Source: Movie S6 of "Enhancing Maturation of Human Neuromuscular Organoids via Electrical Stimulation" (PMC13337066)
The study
The authors grow neuromuscular organoids (NMOs), which contain spinal cord neurons and skeletal muscle, from human induced pluripotent stem cells. They apply electrical pulse stimulation at different ages and for different durations, and test what it does to the organoids.

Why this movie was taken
It belongs to a set filmed at several ages (days 30 to 60), with and without earlier stimulation training, to compare responses to pulses. This one is a day 50 non-paced control: it had no stimulation training before, but pulses (10 V, 10 ms, 1 Hz) are applied for the recording. By the text the line is WTC-11 with mEGFP-tagged titin, but the view appears to be transmitted or reflected light with no fluorescent marker shown. Single panel with black bands above and below; a second object is cut off by the top edge. The neural and muscle regions are not labelled. Scale bar 1 mm. No clock is printed; frame interval and pulse onset are not stated, and many frames are duplicates.

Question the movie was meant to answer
Does the organoid move or change shape while pulses are applied, and if so where and with what timing?

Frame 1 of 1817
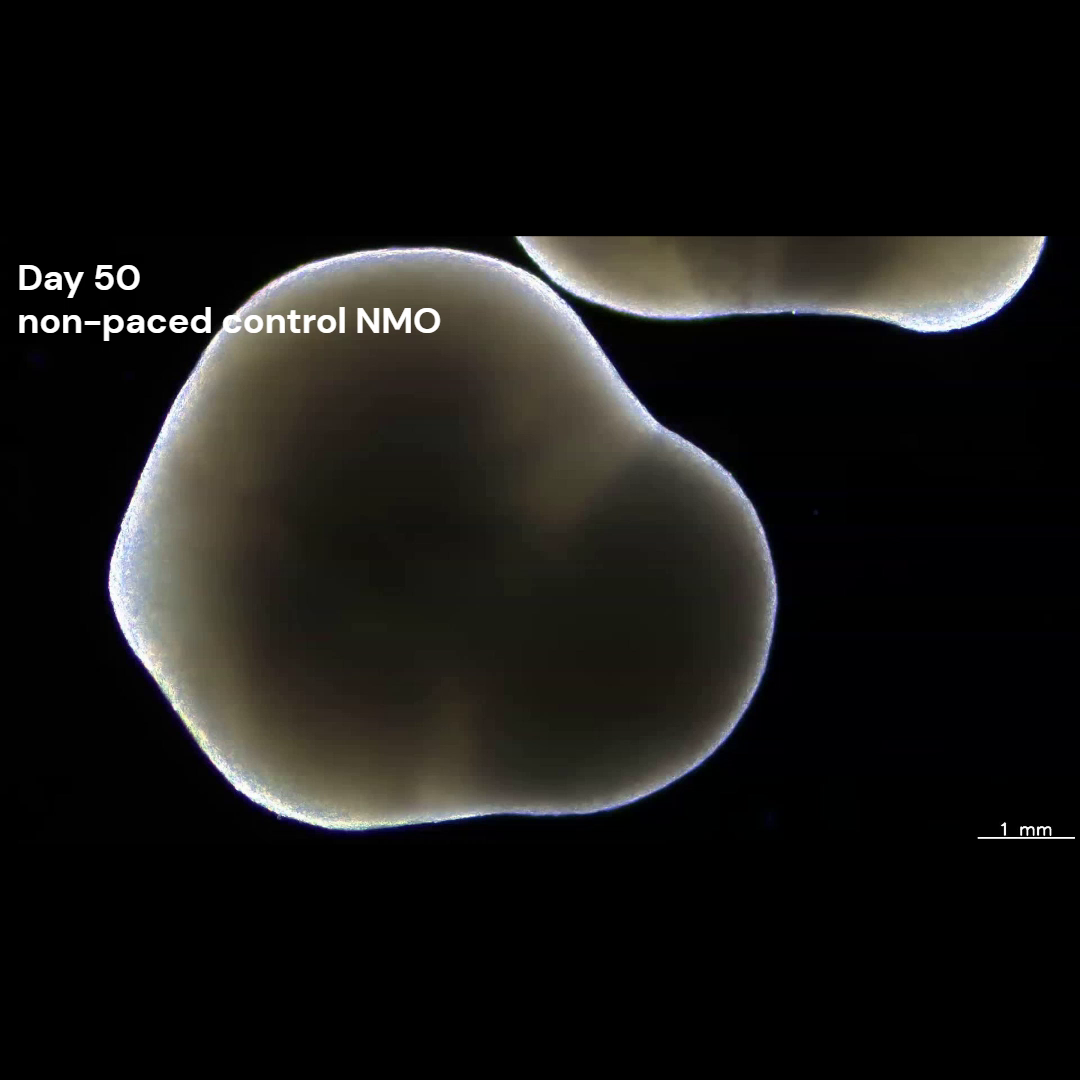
This human neuromuscular organoid combines spinal cord neurons and skeletal muscle in one tissue. In published NMOs, neuromesodermal progenitors produce both lineages, which sort into neighbouring domains. Motor axons then grow into the muscle and release acetylcholine at neuromuscular junctions. The muscle fibre depolarises, calcium leaves the sarcoplasmic reticulum, and sarcomeres, with titin as their molecular spring, shorten.

The experiment asks whether 1 Hz pulses make this untrained tissue move at day 50. A 10 ms pulse could excite motor axons or depolarise muscle membrane directly, so movement alone would not prove working synapses. Twitches locked to the pulses would point to evoked contraction, whereas irregular ones would suggest spontaneous activity.

The organoid has grown into a compact mass about 7 mm across, with a smaller rounded lobe joined to the main body at shallow clefts. Its outline is smooth and unbroken. The centre is dark because thick tissue blocks light; a starved or dying core is plausible at this size but cannot be read from this contrast. The lobes may reflect separate tissue domains, but without markers neither can be called neural or muscle. One frame cannot show whether the muscle is resting or contracted, so this outline serves as the reference for later movement.

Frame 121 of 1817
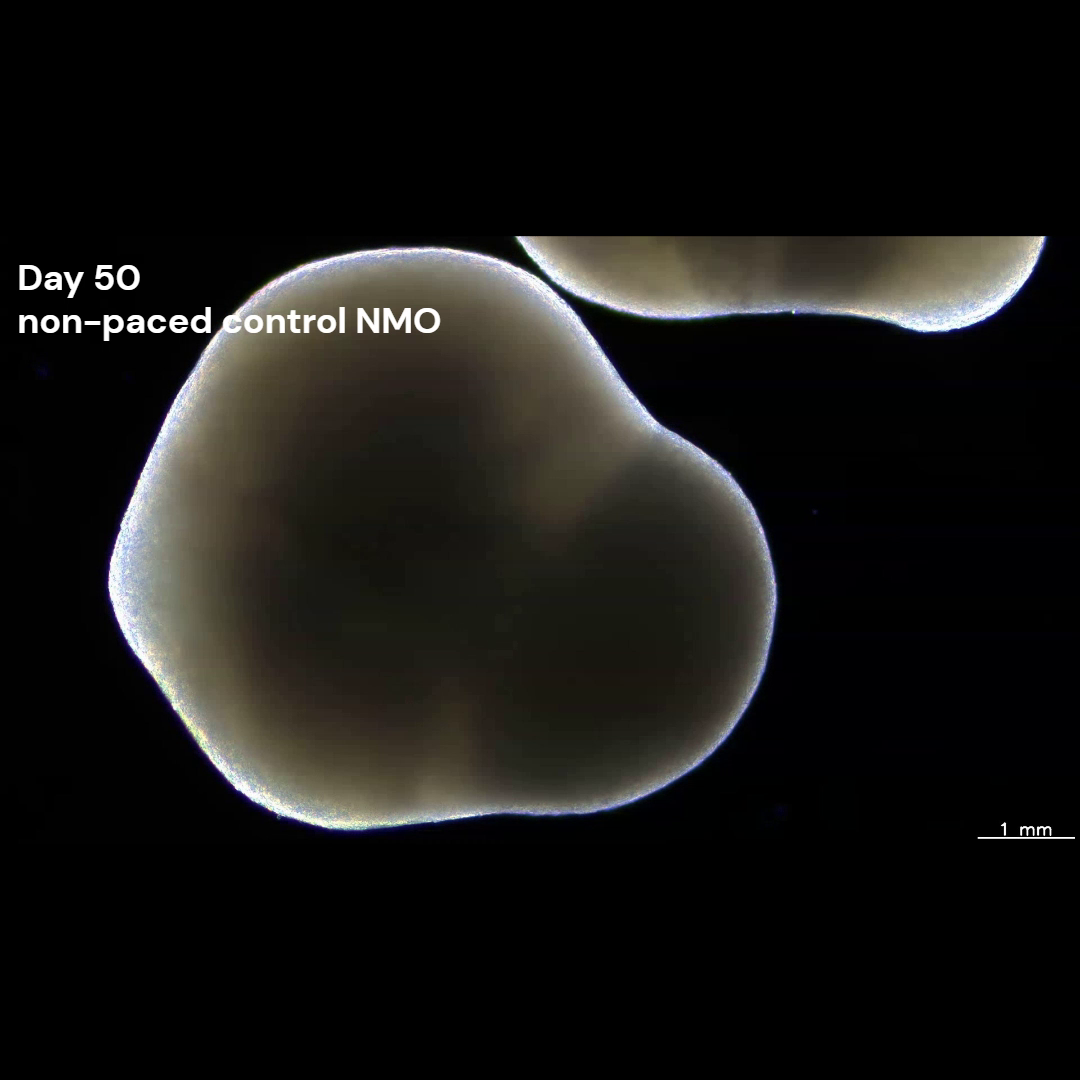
The organoid shows no visible contraction over this interval. Its outer margin, the clefts beside the smaller lobe and the paler bands inside the tissue all hold their positions, and the neighbouring tissue stays equally still. The muscle therefore produced no sustained shortening large enough to deform the mass, and there is no sign of a slow build-up of tension.

This stillness does not show that the muscle is unable to contract. Pulses may not have started yet, and a brief twitch that relaxed fully between the sampled moments would be missed. If pulses were already running, the likely explanations include too few mature, aligned fibres, a field too weak to bring axons or muscle membrane to threshold, or local shortening absorbed by the surrounding soft, non-contractile tissue. Fibres deep in the opaque centre could also move unseen. The outline remains a good resting reference for now.

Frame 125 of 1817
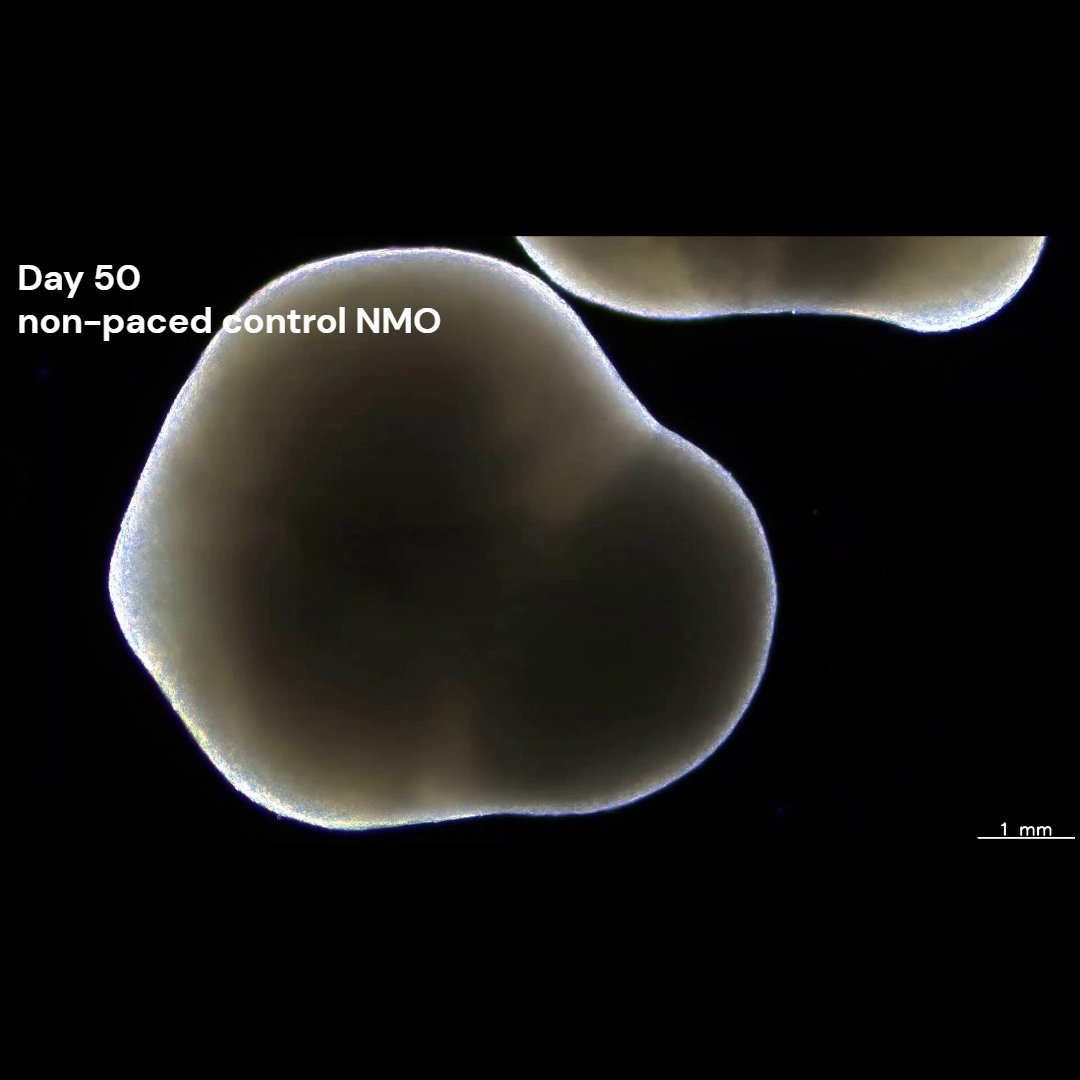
The organoid stays mechanically quiet over these few frames. The free margin of the smaller lobe, where even slight shortening of underlying muscle could show as a pull on the surface, keeps the same curve and position, and the clefts and neighbouring tissue do not shift either. The faint change in shading inside the mass comes without any displacement and looks like video compression, so it should not be read as fibres thickening or shortening.

Closely spaced frames make it less likely that a twitch came and went unseen here, but they cover only a short stretch. At 1 Hz the muscle would have most of each second to relax, so this window could simply fall between pulses, or before pacing began. The stillness therefore cannot yet separate resting muscle from muscle that fails to respond, or from contraction too weak or too deep to move the surface.

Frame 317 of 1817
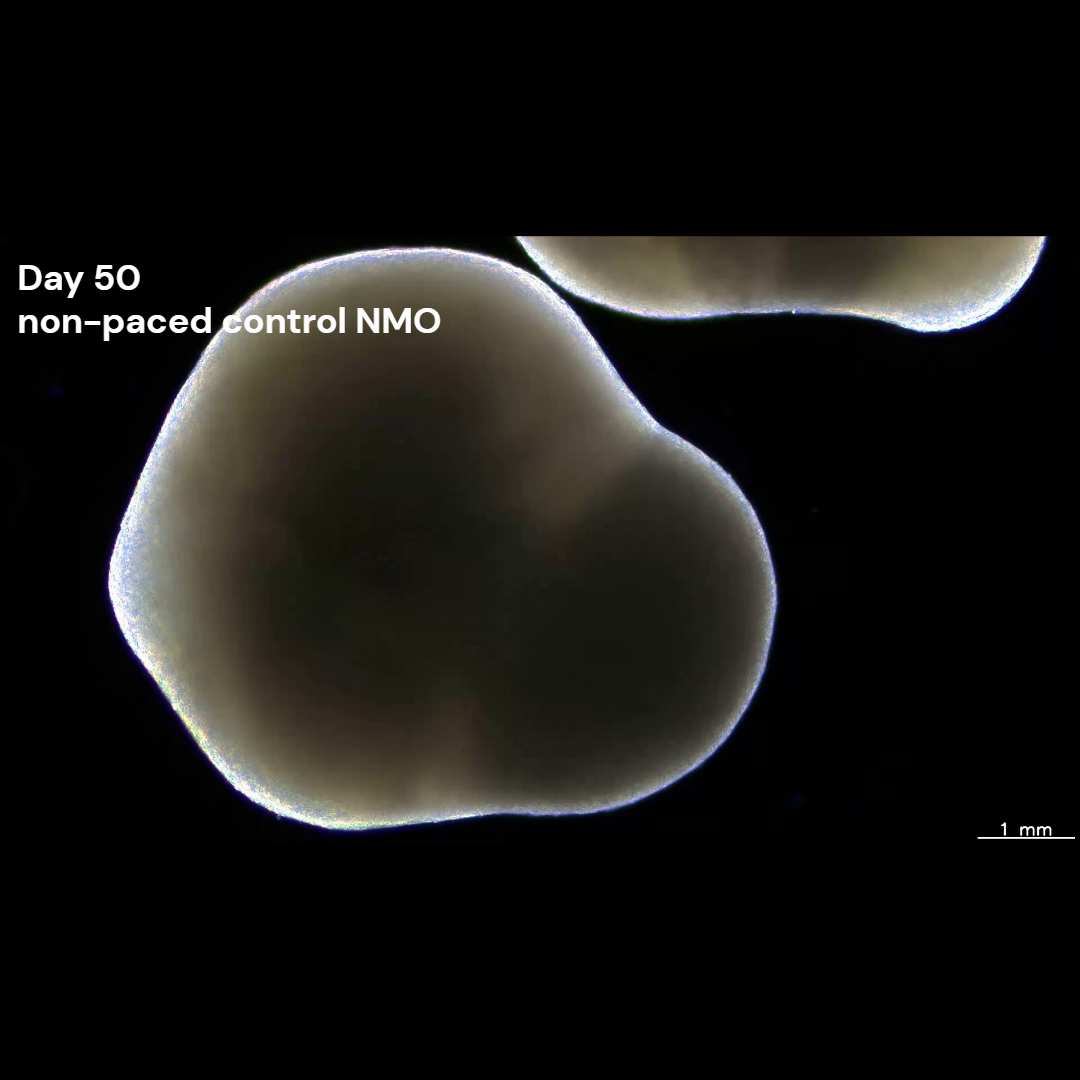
The organoid makes one small, slow movement before any pulse is labelled, probably a weak spontaneous contraction. It first rests for most of this stretch, with the smaller lobe's margin steady to within about 3 µm. Then, over roughly frames 257 to 273, the lobe's flank beside the upper cleft draws in by about 10 µm while its underside bulges out by a similar amount, and most of this relaxes by frame 313. The neighbouring tissue and the main body's far margin do not shift, so the whole field is not drifting.

Opposite movement of two flanks is what local shortening should do in almost incompressible tissue: fibres pull one side in and the displaced volume swells elsewhere. Motor neurons firing on their own could drive it, as could spontaneous calcium release in immature muscle. A disturbance of the medium, or an unlabelled test pulse, could also have nudged the lobe.

It happens once, without a rhythm. At frame 317 the upper flank is again about 10 µm in from rest, which may be the start of another pull.

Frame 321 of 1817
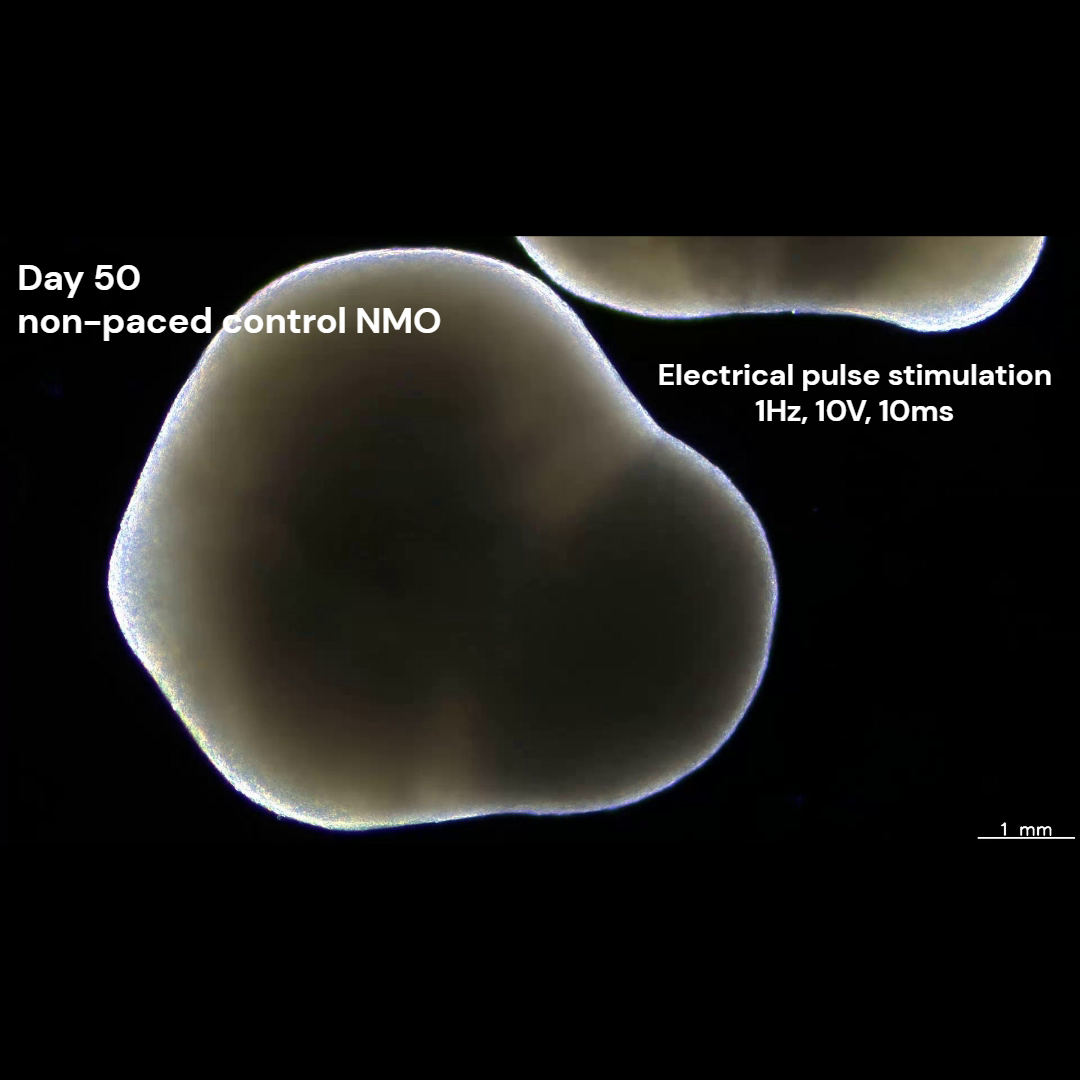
The organoid contracts as the caption announcing 1 Hz, 10 V, 10 ms pulses appears. In the four frames since the last moment, the smaller lobe's flank beside the upper cleft jumps inward by nearly 30 µm, to almost 40 µm from rest, while the lobe's tip starts to push outward by about 10 µm. Resting variation was about 1 µm, and the neighbouring tissue moves far less, so this is local deformation and not a shift of the field.

The speed and pattern fit a first evoked twitch. A pulse that reaches threshold, through motor axons or muscle membrane directly, should release calcium and shorten sarcomeres within tens of milliseconds. Fibres in or near the upper flank probably pull it toward the cleft, and the lobe swells elsewhere because its volume barely changes. The match with the label suggests that pulses began here, although a label does not record the current.

One movement does not show which cells were excited. Repetition about once per second, with relaxation in between, would establish pulse locking.

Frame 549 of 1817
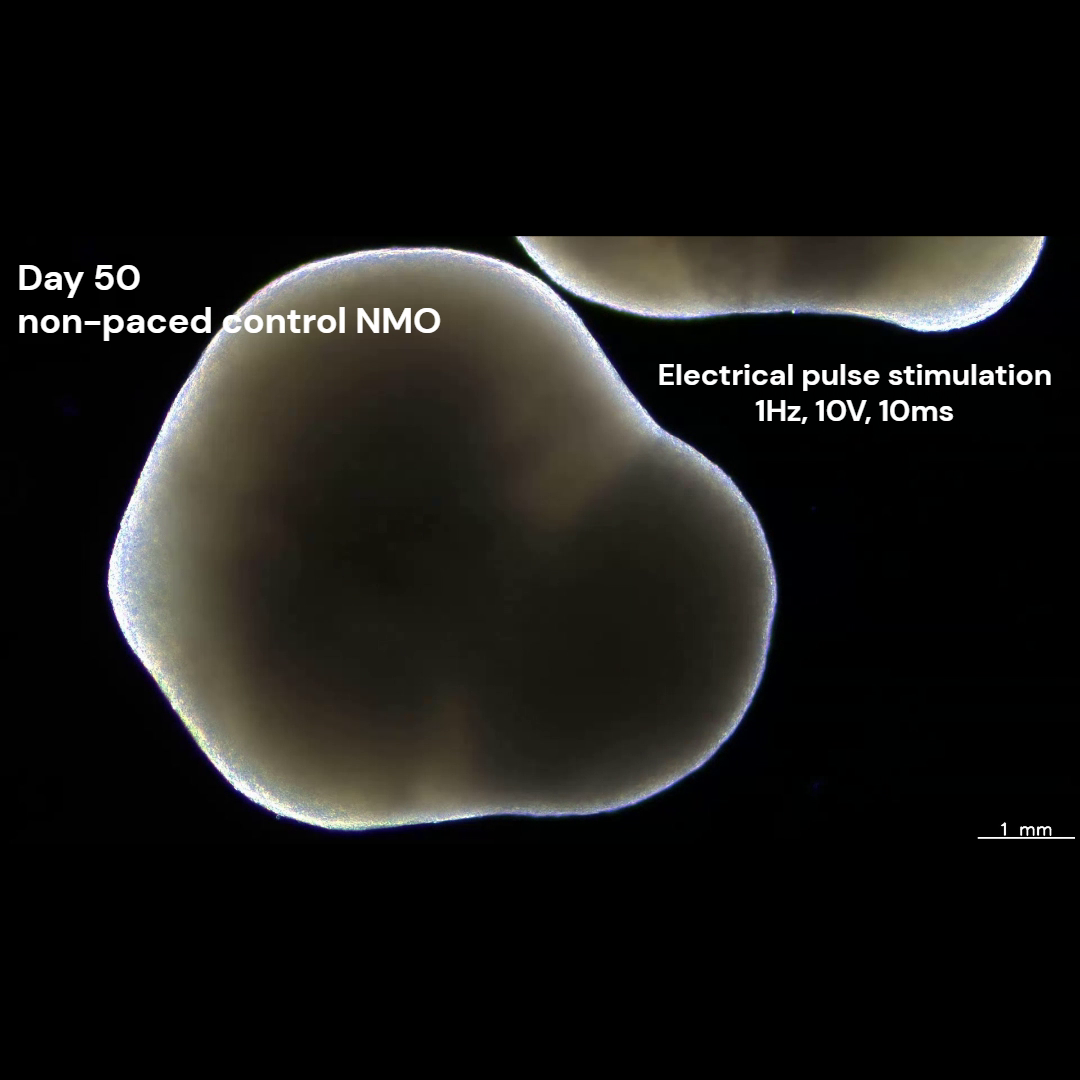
The organoid's smaller lobe now twitches in time with the pulses, on top of a large contraction that relaxes only partly. After the first inward jump of the upper flank, a second follows about 30 frames later and takes it to roughly 55 µm from rest, before the first has worn off. The lobe's tip meanwhile bulges outward by about 40 µm and pushes a nearby particle aside. The muscle is therefore summing its first responses, which means relaxation is slower than the gap between pulses.

Further inward strokes follow about every 30 frames, each quick in and slow out, by some 14 µm on average. If every pulse evokes one twitch, 30 frames are one second. The underside swings outward as the upper flank moves in, as expected when shortening on one side displaces tissue to the other.

The mean pull eases to about 30 µm by the end of this stretch. Calcium-store depletion, synaptic depression or stretching of the surrounding soft tissue could cause that. The tip also makes one separate inward tug near frame 497, slower and not pulse-locked, probably from other fibres or a change in how load is shared.

The neighbour shifts by about 10 µm at onset and then drifts back, so it may be pushed or may respond weakly itself.

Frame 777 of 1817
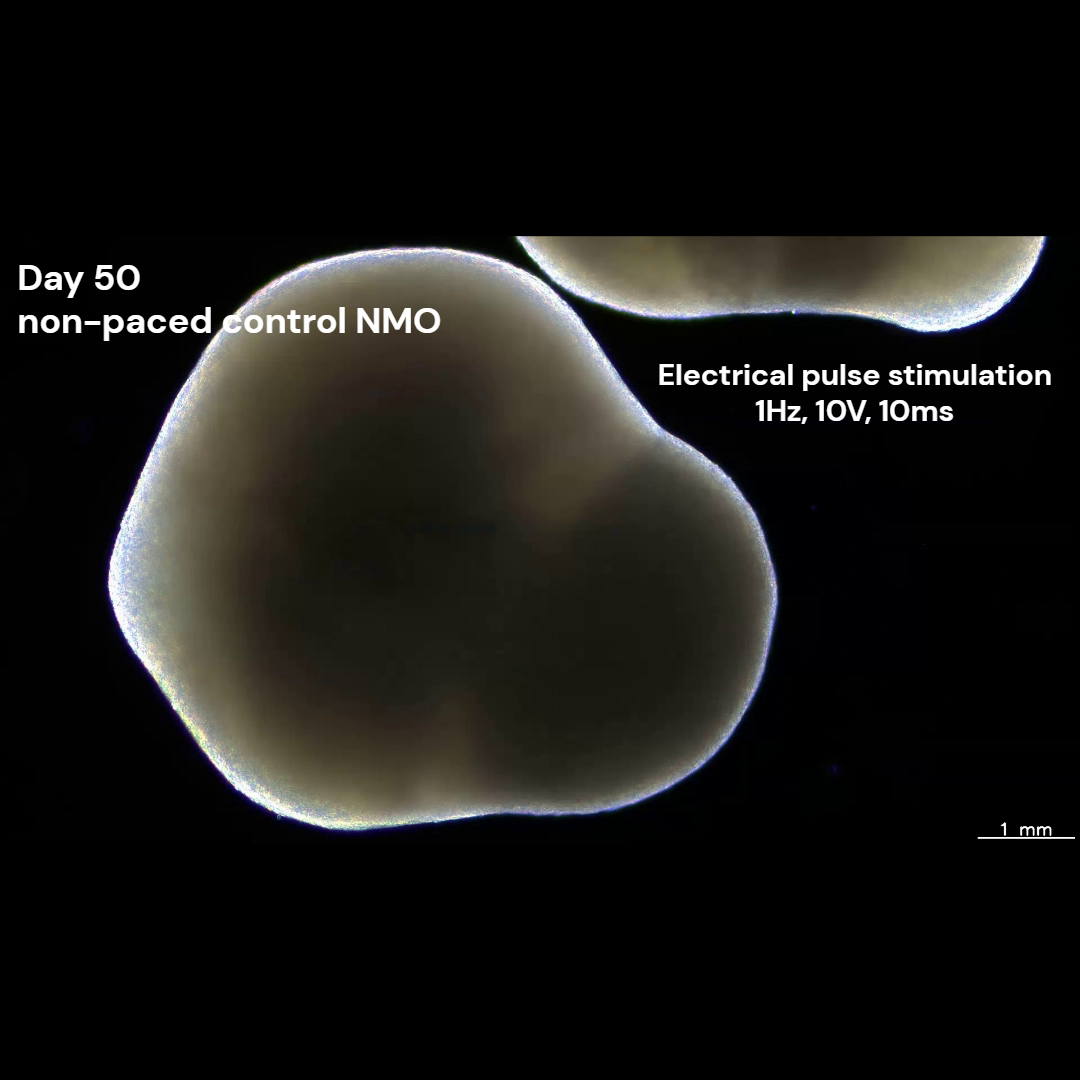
The organoid keeps answering the pulses one for one. Eight inward strokes of the smaller lobe's upper flank follow each other about 30 frames apart, averaging 10 µm. Each takes roughly a fifth of the cycle to pull in and most of the rest to ease back, while the underside moves out in exchange. This quick-in, slow-out sequence is what repeated muscle twitches should produce, and passive settling would not keep the beat.

The sustained part of the contraction is fading: the upper flank averages a little over 20 µm from rest, down from about 30 µm, and the underside bulge shrinks with it. The muscle is therefore still excited by each pulse but holds less tension between them.

Relaxation is slow for skeletal muscle. Engineered human stem-cell-derived muscle half-relaxes in about 0.15 s [PMC9745484], whereas this flank needs most of a second if 30 frames are one second. Slow calcium removal in immature fibres could explain it, but so could a soft, viscous load that recoils slowly. The tip again makes slower inward movements that are not locked to the pulses.

